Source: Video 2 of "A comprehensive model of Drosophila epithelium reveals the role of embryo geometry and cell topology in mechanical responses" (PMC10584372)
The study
The authors probe the mechanics of the epithelium in living Drosophila embryos at cellularization, when the forming cells are still open on their basal side. A soft fluorescent polymer (PDMS) cantilever is used to pull on the tissue; its bending allows the applied force to be calculated.

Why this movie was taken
It shows a pulling experiment with nuclei labelled as well as cell outlines. Magenta is CellMask membrane dye, injected into the perivitelline space; green is the BODIPY-dyed cantilever; cyan is Histone-RFP, marking nuclei. In the general protocol the embryo is slit ventrally, the tip enters a dorsal cell through its basal opening, and the cantilever base is moved parallel to the cell layer at 0.5 µm/s for about 60 s, held for about 60 s, then rapidly withdrawn. Timings for this particular movie are not given. Confocal imaging, single panel, cell layer running vertically; no printed clock or scale bar.

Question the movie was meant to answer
What happens to the cell layer and its nuclei during a cantilever pulling experiment?

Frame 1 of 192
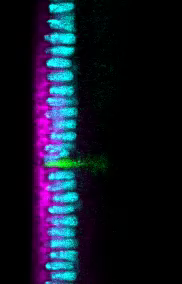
The Drosophila embryo is turning a syncytium into an epithelium: membrane grows inward between nuclei that share one cytoplasm, partitioning them into columnar cells. At this stage, each forming cell still opens basally into the yolk-side cytoplasm. From other work, apical and lateral membranes with their cortical actin, an actomyosin network at the basal furrow tips, and microtubules around each nucleus are candidate bearers of mechanical load; magnetic-bead pulling found microtubules a major contributor at this stage [PMC6509404]. The basal opening lets the cantilever enter a cell without piercing its membrane, so a sideways pull can test how far force spreads through neighbours, how much the layer stretches, and whether it springs back on release. Histone-RFP adds whether the nuclei travel with their cells or get squeezed.

The layer now looks essentially unstretched. Its nuclei form a single row, each elongated along the apical-basal axis, as expected during cellularization, and fairly evenly spaced. CellMask is strongest at the apical surface, where dye from the perivitelline space meets the membrane. Between the nuclei it drops off about halfway down their length, so the furrows have probably advanced only that far. The cantilever already reaches from the basal side to near the apical surface. Nuclei on one side press close to it and look less distinct, probably displaced by the insertion or an early push; a single frame cannot say whether pulling has begun.

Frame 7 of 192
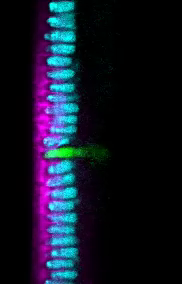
The pull is now under way, and the forming epithelium carries it as a connected sheet. After barely moving at first, the cantilever travels along the layer, and nuclei on both sides follow it. Those nearest move most and those several cells away progressively less, which argues against drift of the whole embryo. Ahead, nuclei crowd together; behind, the gap next to the cantilever widens, so one side is being compressed and the other stretched.

The trailing nuclei are not being pushed directly, so they must be towed, probably through continuous apical and lateral membrane with its cortex, though viscous drag from the shared cytoplasm could contribute. The nearest trailing nuclei also tilt, their basal ends leading and apical ends lagging. This suggests greater resistance apically, or freer movement near the open basal side, but the cantilever's own slight tilt could also impose such shear. Whether this deformation is elastic cannot be judged until release.

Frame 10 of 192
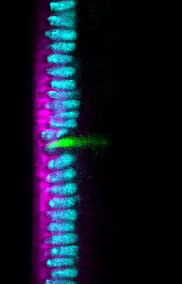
The layer is taking up more shear and stretch, and the pull still spreads many cells in both directions. As the cantilever advances, the neighbouring nuclei follow by only about two thirds of its travel. The movement fades with distance but has not vanished at the field's edges, roughly ten cells away on each side, where nuclei still cover a little under a fifth of it. The gap behind the cantilever therefore widens as the spacing ahead tightens, and the similar reach on the towed side favours lateral coupling between cells over direct pushing.

The cantilever now slants, its apical tip trailing its more basal part, and the nearest towed nuclei slant the same way. This fits the apical region resisting more, probably through its membrane and cortex, though base motion also sets the cantilever's angle. The nucleus just ahead is being pinched into a broad apical part and a thin basal part, so nuclei near the contact deform rather than simply travel. Faint Histone-RFP appearing behind the tip is probably the entered cell's own nucleus, pushed aside or out of focus. The apical layer shows no obvious tear.

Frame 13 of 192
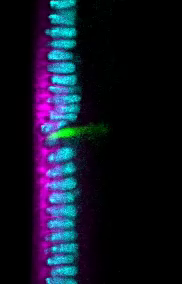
The pull still spreads through the layer with no visible break, and it now moves the apical membrane as well as the nuclei. CellMask patches beside the contact shift along with their neighbouring nuclei, so whole cells are being displaced rather than nuclei sliding through a stationary apical surface. The nearest nuclei cover about two thirds of the cantilever's travel, falling to roughly a fifth at the field's edges. Force therefore probably reaches beyond the field, although slight embryo drift could add to that distant motion.

On the compressed side, several nuclei now tilt with their basal ends leading and extend slightly further basally, probably because crowded nuclei can escape most easily toward the open side. Behind the cantilever the gap keeps widening, so strain concentrates around the entered cell; the pinched nucleus is nearly in contact.

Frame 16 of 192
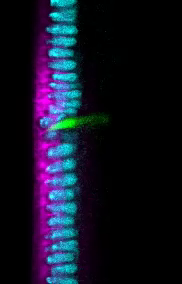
The layer keeps deforming as a connected sheet, with strain now building most steeply at the entered cell. After one essentially repeated image, the cantilever advances steadily. The nearest towed nuclei cover only about half its travel, less than the two thirds I noted earlier, while nuclei at the field's edges still shift slightly, by about a fifth or more.

The CellMask-labelled boundary behind the gap moves with its neighbouring nucleus and lags the tip. The entered cell is therefore probably being stretched, although the tip could also be slipping within it. Faint Histone-RFP behind the tip follows much of its motion, and a dim, more basal patch emerges as the gap widens. Both could be displaced parts of the entered cell's nucleus, or one a neighbour from another focal plane.

Ahead, nuclei remain crowded and basally shifted, and the pinched nucleus keeps its thin basal extension. The apical membrane shows no obvious break, so load can still pass between cells.

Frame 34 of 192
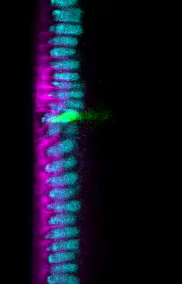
Pulling gives way to a hold, and the layer now bears a nearly constant stretch. The cantilever, which had been advancing by almost half a cell spacing per new image, slows within a few images to a creep and adds only about half a spacing over the whole interval. Nuclei and CellMask patches on both sides stall with it, so the sheet neither tears loose nor slides back while the load stays on.

The remaining motion is slow yielding. Nuclei next to the contact creep on by about a third of a spacing on both the towed and the compressed side, and those at the field's edges by about a tenth. The cantilever meanwhile becomes less slanted. If its base is stationary, a soft cantilever that straightens as its tip creeps forward reports falling force, as expected when a viscoelastic tissue relaxes under load; the base is outside the view. The nearest towed nuclei keep their tilt, and those ahead stay crowded, with the pinched nucleus pressed against the tip.

Release begins at the very end. Nuclei suddenly shift basally, most strongly on the formerly leading side, and start back against the pull, while CellMask and the cantilever appear not to have moved. The labels were probably imaged one after another, so the nuclear image caught the withdrawal first. Histone-RFP now fills the tip's place, probably nuclear material moving back as the tip leaves.

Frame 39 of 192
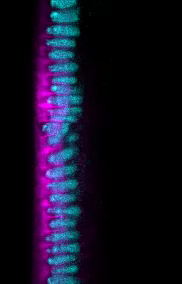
The cantilever has been withdrawn, and the layer is springing back, so at least part of its deformation was stored elastically. Once the tip is gone, nuclei and CellMask patches on both sides shift opposite to the pull, fast at first and then more gradually. This recoil is largest beside the entered cell and fades over many cells, mirroring how the pull spread. Membranes and nuclei return together. Recovering tension on the towed side and relief of compression ahead probably both contribute, with cytoplasmic viscosity slowing the return.

The nearest towed nucleus becomes slightly more tilted before it straightens, because its apical end springs back ahead of its basal end. The apical region therefore probably recoils more quickly, although withdrawing the tip basally could also drag the basal ends. Recovery is still incomplete: the nearest towed nuclei have regained a little over a third of the distance they will need to reach a perpendicular, evenly spaced row, and the nuclei ahead stay crowded.

The exposed contact site contains a broad, irregular mass of Histone-RFP, probably the entered cell's distorted nucleus, perhaps with a squeezed neighbour. The surrounding layer remains continuous, but local damage to the entered cell cannot be excluded.

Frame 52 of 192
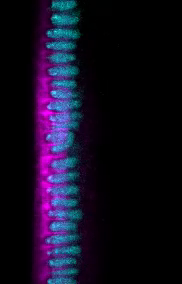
The layer keeps relaxing after release, and the recoil is slowing, as expected for a viscoelastic sheet in which stored stress works against cytoplasmic and cortical drag. Nuclei on both sides continue opposite to the pull. Those beside the entered cell travel farthest, about three quarters of a cell spacing, while those near the field's edges move roughly a quarter to a third as far. CellMask patches still return with their nuclei.

Shear is recovering too: the basal ends of the nearest towed nuclei swing back farther than their apical ends, so these nuclei regain much of their apical-basal alignment. Spacing ahead of the contact begins to open, although crowding persists.

Local recovery lags. The Histone-RFP mass now resolves into two lobes joined basally in a horseshoe shape, either one nucleus bent around the former tip or two overlapping nuclei. The join lies just basal to where CellMask ends, so it probably passes beneath the tip of an unfinished lateral membrane. The dim basal patch fades, probably by leaving focus or rejoining this mass. How much deformation remains permanent is still unclear.

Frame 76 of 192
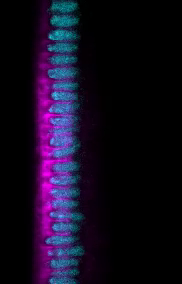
The layer is in a slow late phase of recovery, creeping back rather than snapping. Nuclei and their CellMask-marked boundaries still drift opposite to the pull, farthest around the contact, almost not at all at the far edge of the formerly towed side, and modestly at the other. This persistent, graded creep fits remaining elastic stress working against cytoplasmic and cortical drag, although active cortical remodelling could contribute.

Shape recovers too. The nearest towed nuclei become almost perpendicular to the surface, so most of their shear is gone. On the formerly compressed side, crowded nuclei separate and their basal protrusions retract, as expected if squeezing had pushed them toward the open side.

The horseshoe is opening: its basal bridge thins and dims while one lobe lengthens into a curved nucleus. CellMask between the lobes favours two nuclei in neighbouring cells, one hooked around the other, over my single-bent-nucleus alternative. That residual curve shows that recovery at the contact still lags.

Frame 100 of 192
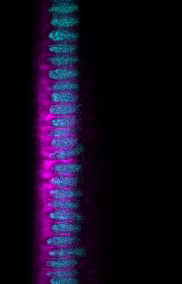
The layer is nearing a mechanical plateau, with most of its recoverable deformation already returned. Over this interval, nuclei and CellMask boundaries near the contact creep only about a tenth of a cell spacing farther opposite to the pull, and those at the edge of the formerly towed side scarcely move. This slowing suggests that little elastic stress remains, although cortical remodelling could also have dissipated some of it.

The clearest local change is in the hooked nucleus, which pulls clear of its neighbour and straightens from a curve into a slanted rod, thinner at its apical end and reaching slightly farther basally than most nuclei beside it. The two now look separate, strengthening the two-nuclei reading. The slow recovery could reflect the nucleus's own viscoelasticity or crowding by its neighbours.

Cellularization meanwhile proceeds. All along the layer, the sharp basal edge of CellMask, about halfway down the nuclei during the pull, now lies close to their basal ends, so lateral membrane is probably growing between them. At the contact, too, a single CellMask boundary lengthens basally. Nuclei on the formerly compressed side remain closely packed, so some residual deformation persists, while the layer shows no visible tear.

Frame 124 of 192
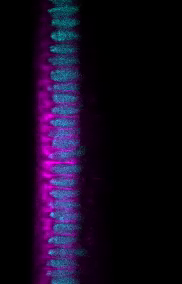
The layer has essentially reached its mechanical plateau, while cellularization carries on across it. Nuclei near the contact and on the formerly compressed side creep about a tenth of a cell spacing farther opposite to the pull, and those on the formerly towed side stay put. Little recoverable stress probably remains, although ongoing cellularization could also contribute to such small motion.

The basal edge of CellMask moves past the basal ends of most nuclei on both sides of the contact. Its near-even advance along the layer fits furrows growing inward and enclosing the nuclei; dye spreading along existing membrane is less likely to give so sharp a moving edge. The boundary beside the contact lengthens in step with the others. It is already a narrow line but looks patchy and slightly broad at first, then becomes cleaner and brighter along the depth of the nuclei. That could be membranes of adjoining cells settling together, but its growth with the rest needs no special repair.

The formerly hooked nucleus remains slanted, its faint basal end still reaching past the row. Two nuclei just beyond it lose their clear separation, probably through overlap in depth or a slight focal change rather than fusion. Crowding there therefore persists, but the layer remains continuous.

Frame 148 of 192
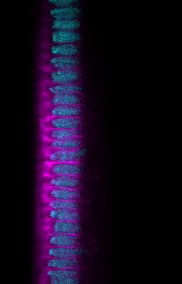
The layer holds its mechanical plateau, and the remaining change is slow cellularization plus local unpacking of crowded nuclei. The basal edge of CellMask now lies a little below the nuclei and keeps moving basally on both sides of the contact. The formerly towed nuclei stay almost in place. Those on the formerly compressed side creep on by up to about a sixth of a cell spacing, still opposite to the pull. This creep is no longer clearly largest at the contact and reaches the field's edge, so slow embryo movement or ongoing cellularization probably contributes, alongside any residual elastic recovery.

The two nuclei that had lost their separation become distinct again early in the interval, and CellMask-labelled material is now visible between them. That rules against fusion and fits overlap in depth giving way to side-by-side packing. The nearer one narrows, probably as the pair rearranges or part leaves the focal plane.

The formerly hooked nucleus stays slanted, while its faint basal extension dims. A nucleus several cells away on the formerly towed side has a similar, also fading extension, so this feature alone is not evidence of contact damage. The sharp CellMask boundary beside the contact persists, and the layer remains continuous.

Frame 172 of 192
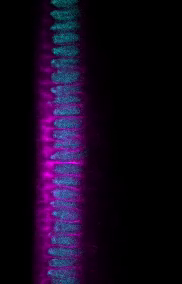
The layer around the former contact is now mechanically at rest, and the little motion left no longer looks like elastic recoil. Nuclei beside the contact hold position, while those toward the far edge of the formerly compressed side still creep by up to about a sixth of a cell spacing, opposite to the pull. Residual stress centred on the contact should move the nearest cells most, so this reversed gradient favours slow embryo movement or ongoing cellularization.

CellMask continues to extend basally beyond the nuclei on both sides of the contact, and the lateral boundaries become easier to follow near the nuclear basal ends. Lateral membrane is probably still lengthening as cellularization proceeds, since the advance outpaces the slight inward shift of the nuclei, although dye uptake may help make it visible.

The formerly hooked nucleus still slants. Its apical end tapers to a clearer point and its basal extension fades further. The sharp CellMask boundary beside it persists, so neighbouring cells remain distinct and the layer continuous, with only subtle local irregularity left from the pull.

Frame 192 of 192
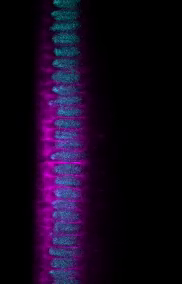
The layer ends the movie at rest and still continuous, with cellularization probably now causing more of the remaining change than the old pull. Nuclei beside the former contact hold position along the layer, and the creep toward the contact from the far formerly compressed edge slows to under a tenth of a cell spacing. A few nuclei, mostly on that side, settle slightly deeper, partly because the whole layer shifts slightly inward. CellMask between nuclei reaches still farther basally on both sides of the contact. It now extends well past the nuclei, and its advance exceeds that inward shift, so lateral membrane growth is more likely than a focal change alone.

The formerly hooked nucleus remains slanted, with a faint basal extension, beside its sharp CellMask boundary. Uneven packing also persists on the formerly compressed side, but without a starting reference for each cell I cannot attribute all of it to the pull.

Overall, the sheet spread a local load across many cells, held it with slow yielding, then recovered quickly at first and slowly later, as a viscoelastic, laterally coupled tissue would. Nuclei moved with their cells and deformed strongly only near the contact. Which structure stored the force remains unresolved here.

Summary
During cellularization, the *Drosophila* embryo's forming cells share cytoplasm through open basal sides but already behave as a laterally connected sheet. No clock is available, so times are frames of 192; about every third frame repeats. The layer starts almost unstretched (frame 1), its CellMask-marked furrows only about halfway down the nuclei. From about frame 3 to 17 the cantilever carries it along: displacement is greatest beside the entered cell and fades to about a fifth of the tip's travel at the field's edges. Nuclei ahead crowd together. Those behind are towed without direct contact, and the nearest tilts, basal end leading. CellMask patches move with Histone-RFP nuclei, so whole cells travel. From about frame 18 to 34 the layer is held: the tip creeps only slightly and the cantilever straightens, probably as tissue yields and force falls.

Withdrawal begins around frame 34, caught first in the nuclear image, and is complete by frame 36. The layer recoils at once, then creeps back through about frame 100, probably as stored elastic stress works against viscous drag. A plateau follows by about frame 124, while distorted nuclei near the contact recover more slowly. Meanwhile CellMask's basal edge advances past the nuclei, at about frames 100–124, and well below them by frame 192, probably because cellularization continues. No visible tear forms.

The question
The pulled layer deforms as a continuous sheet, compressed ahead of the tip and stretched behind, and recovers most of this after release. Nuclei move with their cells; only those near the contact distort strongly. Frames 3–17 show spreading deformation, 18–34 a hold with slow creep, 36–52 recoil, and 52–124 slow recovery. The nearest towed nucleus regains half of its eventual return by about frame 42 and nine tenths by frame 76. By nuclear count, frame 192 restores most near-contact positions seen in frame 1, although the nearest formerly towed nuclei remain about half a spacing short. That residue is uncertain, because the cantilever already occupied space and perhaps loaded cells in frame 1.

The movie answers clearly for visible behaviour, but only partly for mechanics: absolute force, real times and the load-bearing structure cannot be established.

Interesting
1. The nearest towed nucleus tilts basal-end first by frame 10, keeps that tilt through the hold, tilts slightly more just after release as its apical end recoils first (frames 36–39), then straightens by about frame 76. The apical side may resist more and recoil faster than the open basal side. Moderately sure of the shear, less of its cause, since the cantilever also slants and is withdrawn basally. Test by pulling at different depths and angles, and after disrupting actin, myosin or microtubules; bead-pulling work found microtubules a major contributor to epithelial mechanics at this stage [PMC6509404].

2. One nucleus apparently hooks around another near the former tip (frames 39–76), with the bend just basal to the edge of CellMask, then straightens by about frame 100, well after the initial recoil. Nuclei may relax more slowly than the sheet, or be caught beneath an unfinished membrane. Fairly sure of the shape recovery, less of the two-nucleus reading. Test with three-dimensional imaging, a nuclear-envelope marker and altered lamin levels.

3. The furrows seem to keep advancing beside the former contact at much the same pace as elsewhere, so a strong local pull does not visibly stop cellularization. The boundary there is already narrow by about frame 70, lengthens with its neighbours, and ends unusually bright. Fairly sure of the advancing CellMask edge, unsure of the extra brightness, which could be added or damaged membrane or easier dye access. Test with a genetically encoded membrane reporter, calcium and repair markers, and insertion without pulling.

